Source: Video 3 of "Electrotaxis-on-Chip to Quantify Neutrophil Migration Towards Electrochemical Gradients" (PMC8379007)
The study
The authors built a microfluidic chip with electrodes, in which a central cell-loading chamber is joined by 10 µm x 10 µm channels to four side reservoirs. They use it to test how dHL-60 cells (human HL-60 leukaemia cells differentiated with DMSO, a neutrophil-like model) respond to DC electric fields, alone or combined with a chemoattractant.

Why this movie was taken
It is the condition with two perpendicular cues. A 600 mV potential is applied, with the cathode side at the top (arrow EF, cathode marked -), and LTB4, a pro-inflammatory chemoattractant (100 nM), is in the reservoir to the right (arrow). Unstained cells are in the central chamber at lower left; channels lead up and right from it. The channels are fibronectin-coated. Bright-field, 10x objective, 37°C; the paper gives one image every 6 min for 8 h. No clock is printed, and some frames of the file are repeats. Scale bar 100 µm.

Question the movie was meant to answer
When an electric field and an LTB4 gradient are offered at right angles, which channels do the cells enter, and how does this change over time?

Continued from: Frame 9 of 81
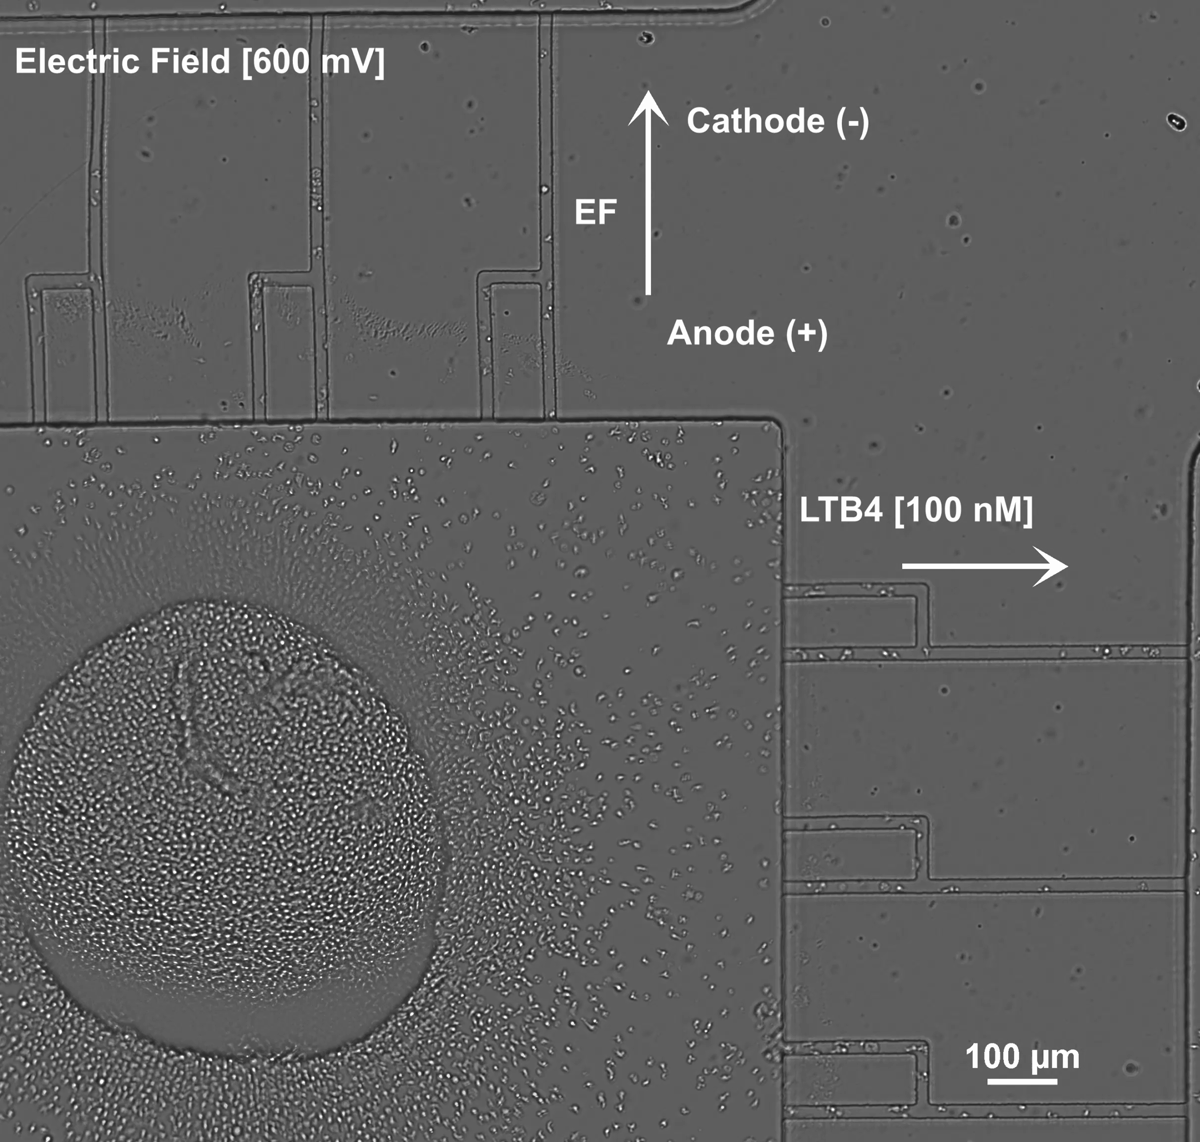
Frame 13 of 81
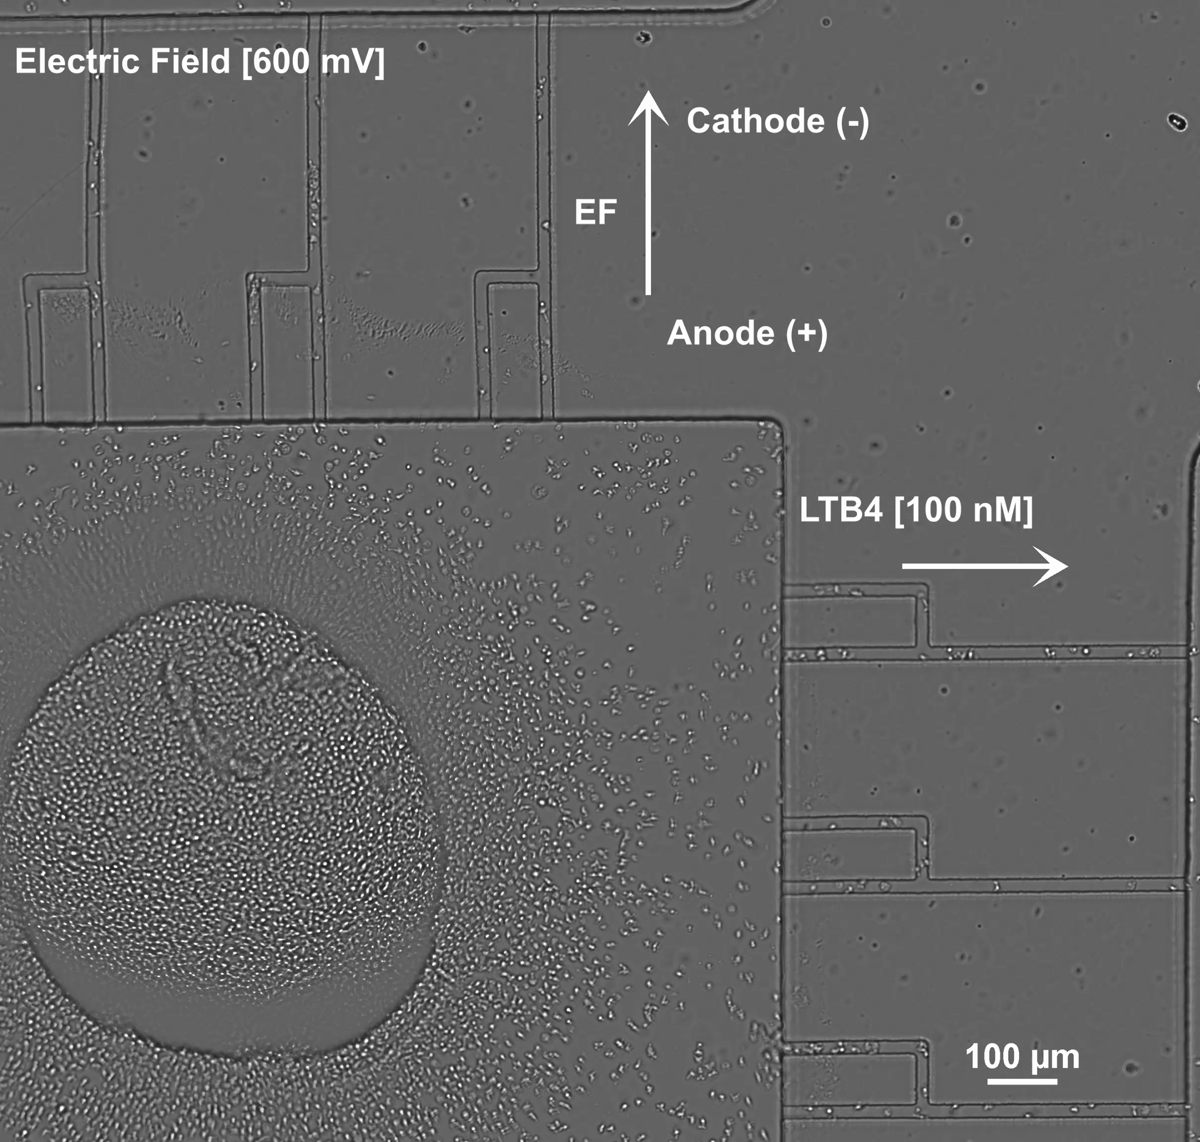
The dHL-60 cells are now spreading as far as the cathode-facing wall while traffic continues in both arms. Cells near that wall have increased by about half over this interval, whereas the zone beside the LTB4-facing wall has gained fewer. The cathode-facing wall is only about half as far from the port, so this is what outward dispersal would produce and need not mean attraction to the cathode.

In the cathode channel nearest LTB4, one body creeps toward the reservoir over successive images at about 2-3 µm/min. The rounded pair that had sat near the reservoir has meanwhile left its place, and bodies now lie nearer the chamber, so movement there goes both ways. In the middle channel, more cells are stacked behind the lodged round body, and one or two have got past it. Bodies in the farthest channel are more strung out.

On the LTB4 side, bodies still occupy the straight channels and loops, with new positions along the uppermost one, so transit continues. The port remains packed, so these migrants are a small fraction; its reshaped creases suggest rearrangement within the cell layer rather than directed departure.

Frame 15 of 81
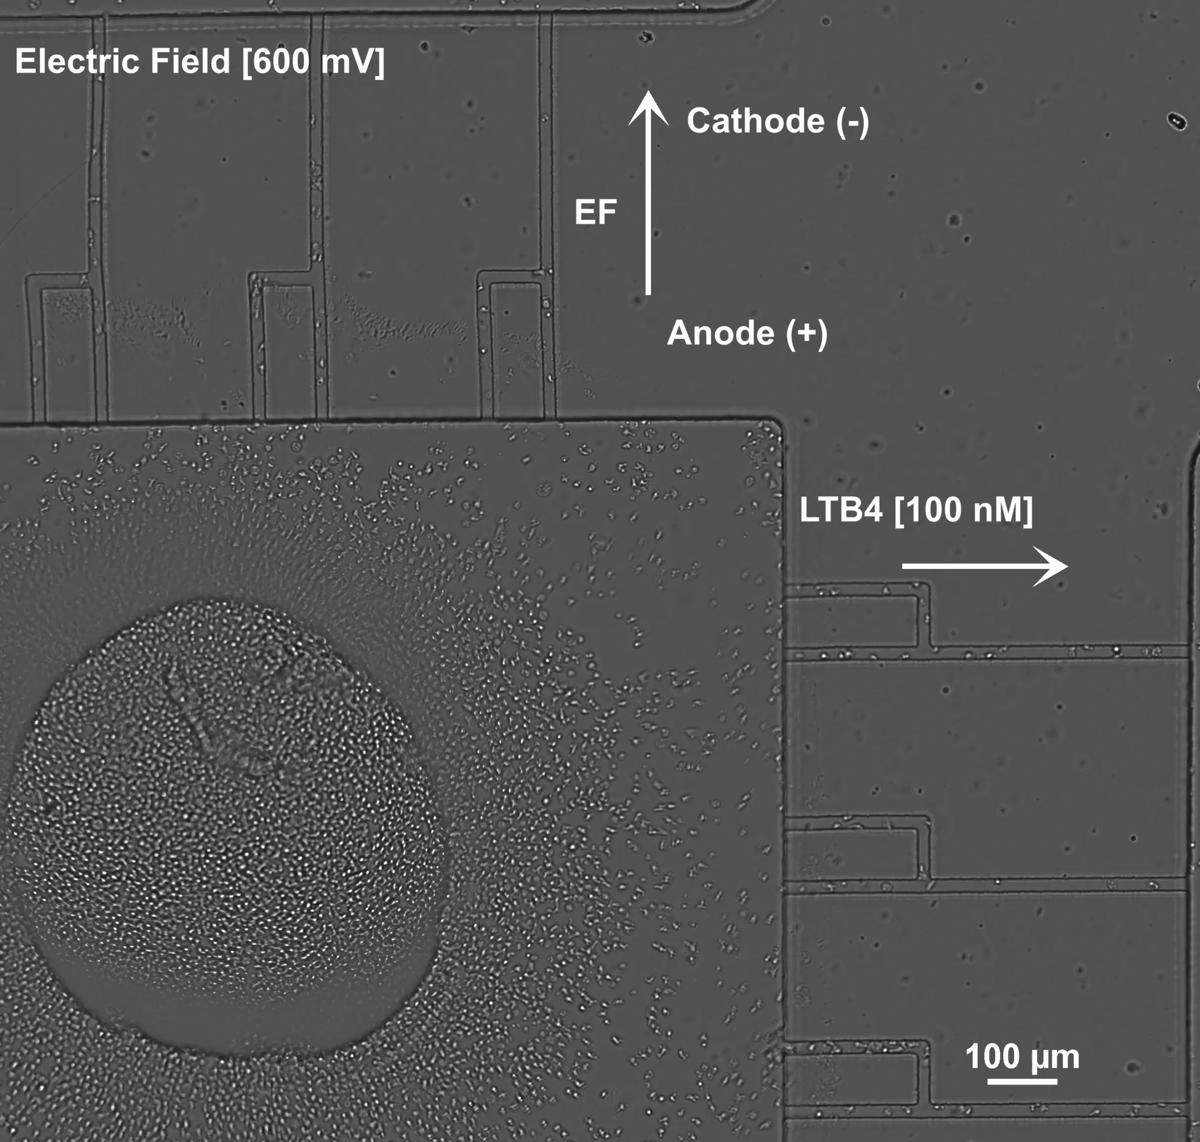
The dHL-60 cells are now collecting where the two cues meet, in the chamber corner between the cathode-side and LTB4-facing walls. Over this interval, cells first line the stretch of wall below the corner, then form a denser group in the corner itself. A cell combining BLT1 and field signals into one front would head this way, but a corner also traps wall-following cells. It has no exit, so this gathering reports orientation at best, not a choice of channel.

Within the uppermost LTB4 straight channel, several bodies now lie nearer the reservoir, consistent with continued forward transit, though I cannot pair them individually. On the cathode arm, a distal pair of small rounded bodies in the channel nearest LTB4 is still there but now sits nearer the chamber, about 430 µm along the channel, so it has drawn back rather than exited. Other bodies gather at that channel's loop junction. In the middle channel, the cells stacked behind the lodged round body have partly dispersed toward the chamber. None of this amounts to sustained electrotaxis.

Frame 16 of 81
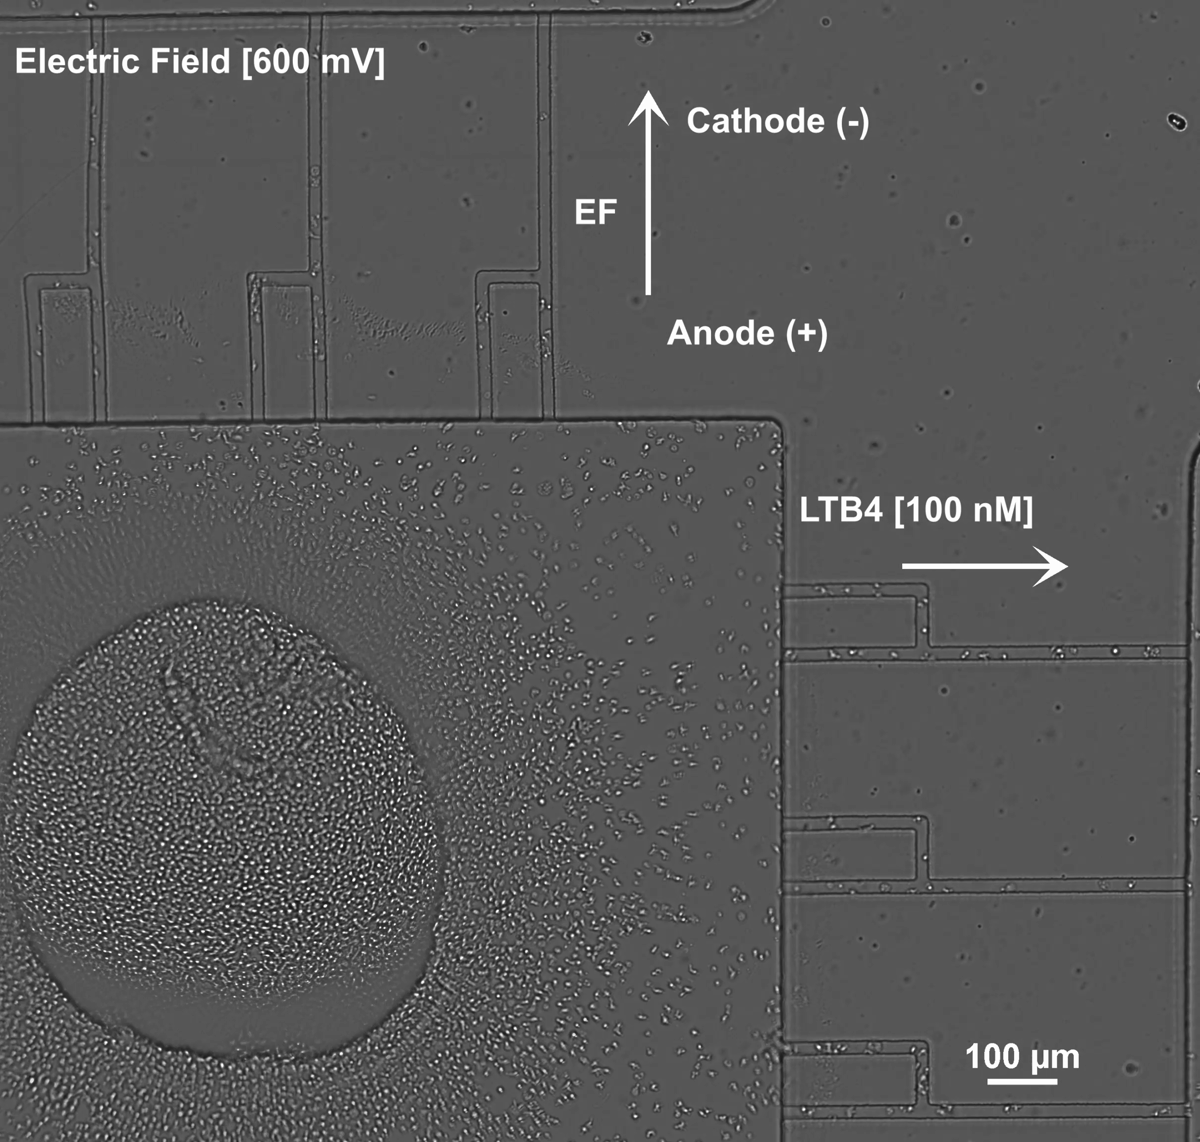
The dHL-60 cells in the lowest LTB4 channel are getting round the loop bend, which supports directed transit better than crowding at a mouth does. Bodies that were strung along its entry leg now crowd the connecting leg beyond the corner. If these are the same cells, BLT1 signalling probably renewed the front toward the source after the turn. The other two LTB4 channels do not repeat this step: the middle loop simply exchanges a few bodies, and the uppermost straight channel has no more cells near its reservoir end than before. Random crawling therefore remains possible.

The dense corner group has largely loosened, so it was a passing gathering rather than a stable response to the combined cues. On the cathode arm, bodies now cluster in the chamber-side leg of the channel nearest LTB4, where new entry or reversal could explain them, and the distal pair holds its place. The middle channel's lodged bodies stay, with fewer cells behind them. In the chamber, outward spreading continues toward the cathode-facing wall. The port crowd remains packed, with only its creases reshaped.

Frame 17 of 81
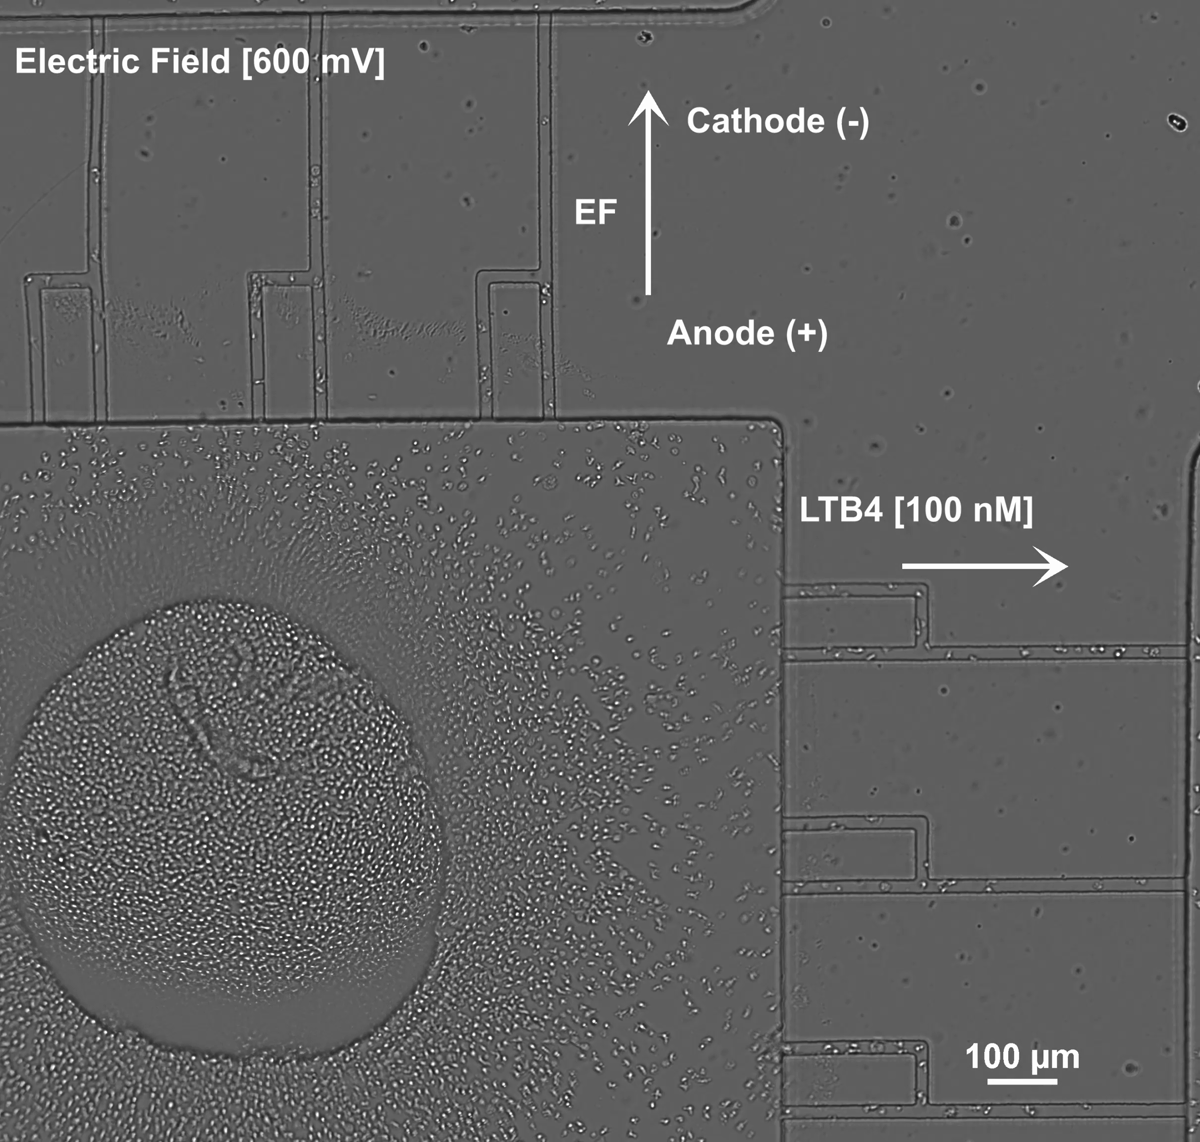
The dHL-60 cells keep moving along the LTB4 arm. In the uppermost loop, more bodies now lie down the connecting leg and one sits at the far corner, while the entry leg still holds several nearer its mouth, so cells are probably being replaced from behind as others round the bend. The lowest loop's connecting leg has thinned since its cells crowded there, while its entry leg is still occupied, though an emptier leg does not prove which way they left.

The cathode channel nearest LTB4 also changed: its chamber-side cluster has dispersed, with bodies now at the loop junction. That favours new entry over reversal for at least some of those cells, but a single step this short does not establish electrotaxis.

In the chamber, cells spreading from the port now reach the cathode-facing wall in numbers, and some form small clumps and short chains, including one against that wall. Brief adhesion or local relay signalling could explain these. The loaded crowd shows no clear depletion.

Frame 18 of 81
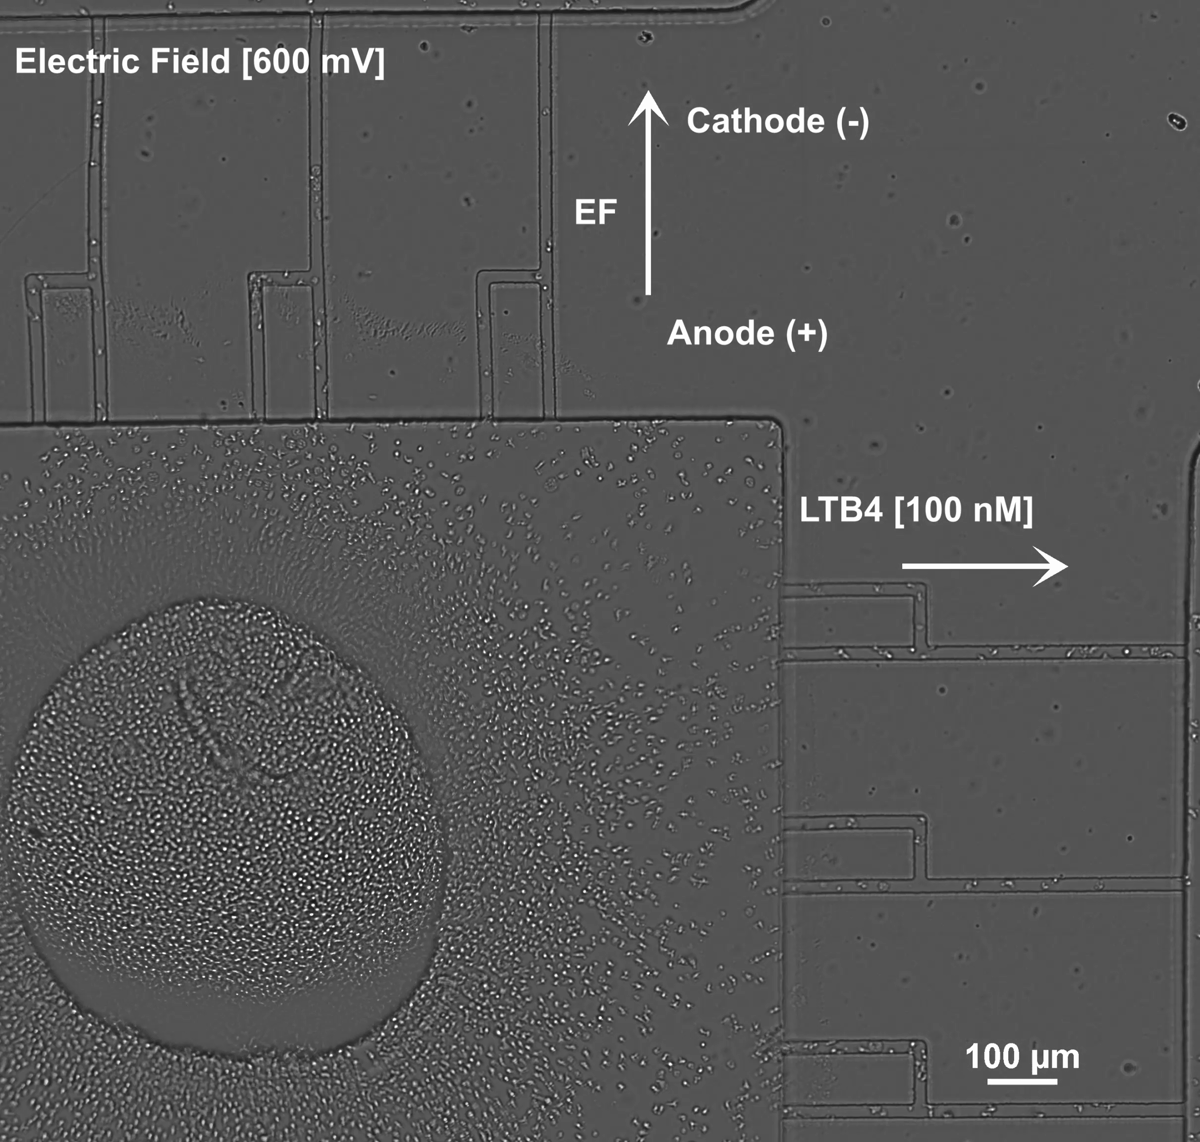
The dHL-60 cells continue to move through both arms, and this time some cathode-side positions also shift the right way. In the cathode channel farthest from LTB4, bodies now lie well up the straight stretch, nearer the reservoir than the main group a moment ago. In the channel nearest LTB4, the distal pair, one paired body, sits about 10-15 µm farther on, and the loop-junction group has shifted the same way, with one part some 60 µm ahead. That fits field-biased front formation, though one step is not separable from random crawling. The middle channel cannot be judged in the same way, because a lodged round body still occupies it and cells collect behind.

On the LTB4 side, the lowest loop again fills its corner and connecting leg as the entry leg thins, and the uppermost entry leg holds fewer bodies near its mouth. Repeated passage suggests continued BLT1-guided transit.

Several chamber clumps and chains have loosened, as brief contacts would, although a small group persists at the cathode-facing wall. The port crowd shows no clear depletion.

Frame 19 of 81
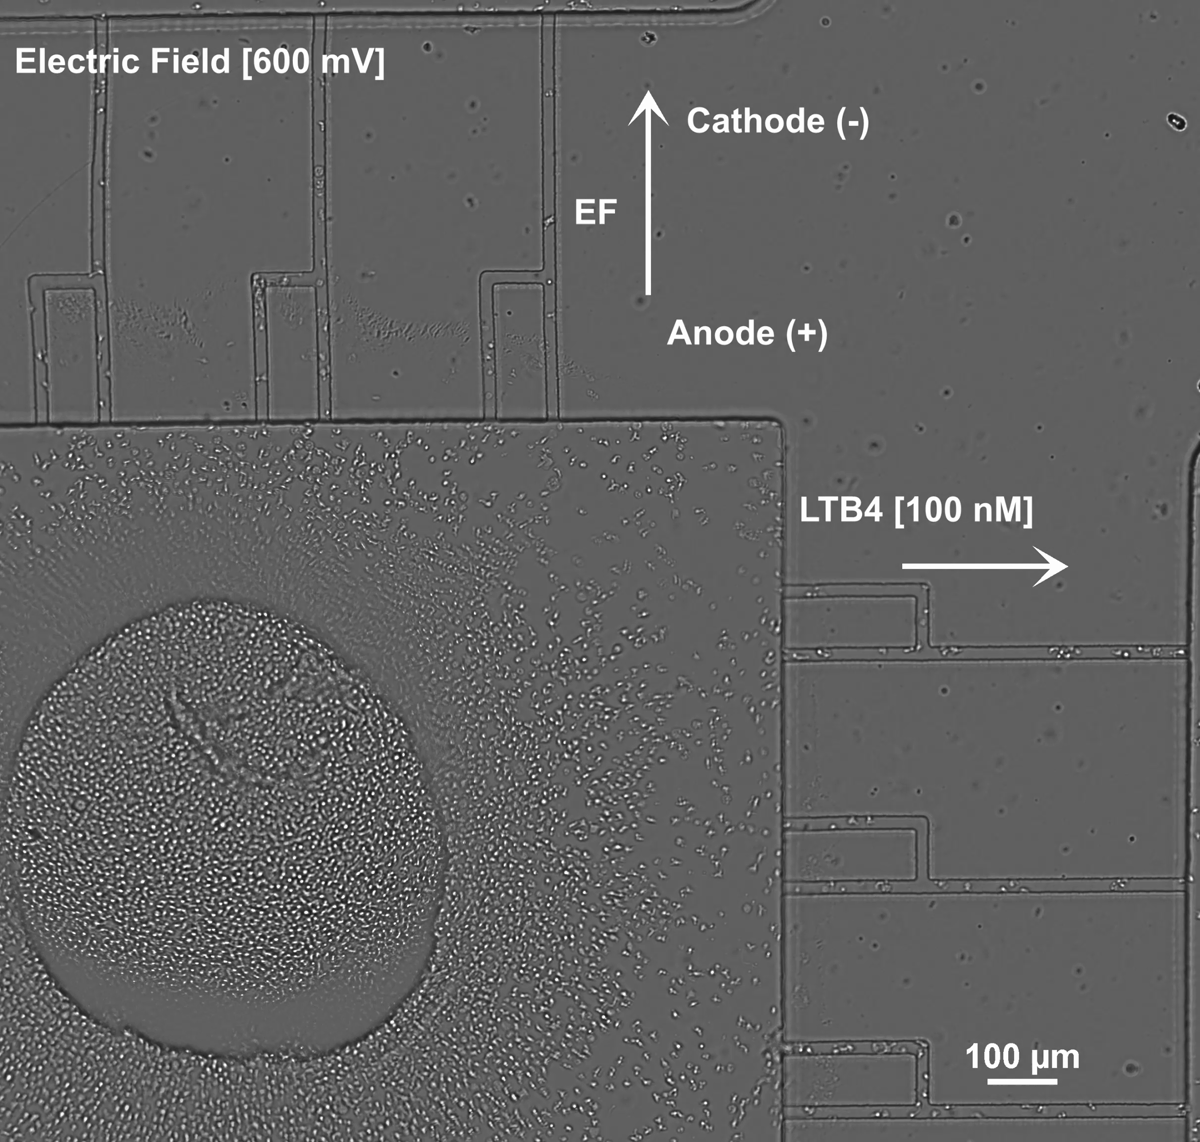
The dHL-60 cells that have passed the bends are still advancing toward LTB4, most clearly in the uppermost straight channel. Bodies spread along its middle have given way to compact groups closer to the reservoir, while fresh bodies sit just inside the loop mouth behind them. That pattern fits a supply of cells whose fronts stay pointed up the gradient through BLT1. The lowest loop's connecting leg stays occupied.

The cathode channel nearest LTB4 now moves the same way as a set. A crawling body lies about 35 µm farther on, near 6 µm/min if it is the same cell, and the distal pair has gained about 25 µm. A small round body stays at the loop junction, edging forward. In other work, DMSO-differentiated HL-60 cells average about 6 µm/min in an LTB4 gradient (PMC7804120), so this is ordinary crawling speed. Against that, in the farthest channel's loop, bodies have left the corner and now lie lower in the entry leg, suggesting that some reversed.

Cells again line the LTB4-facing wall below the corner, so this gathering recurs. The port crowd is not visibly depleted.

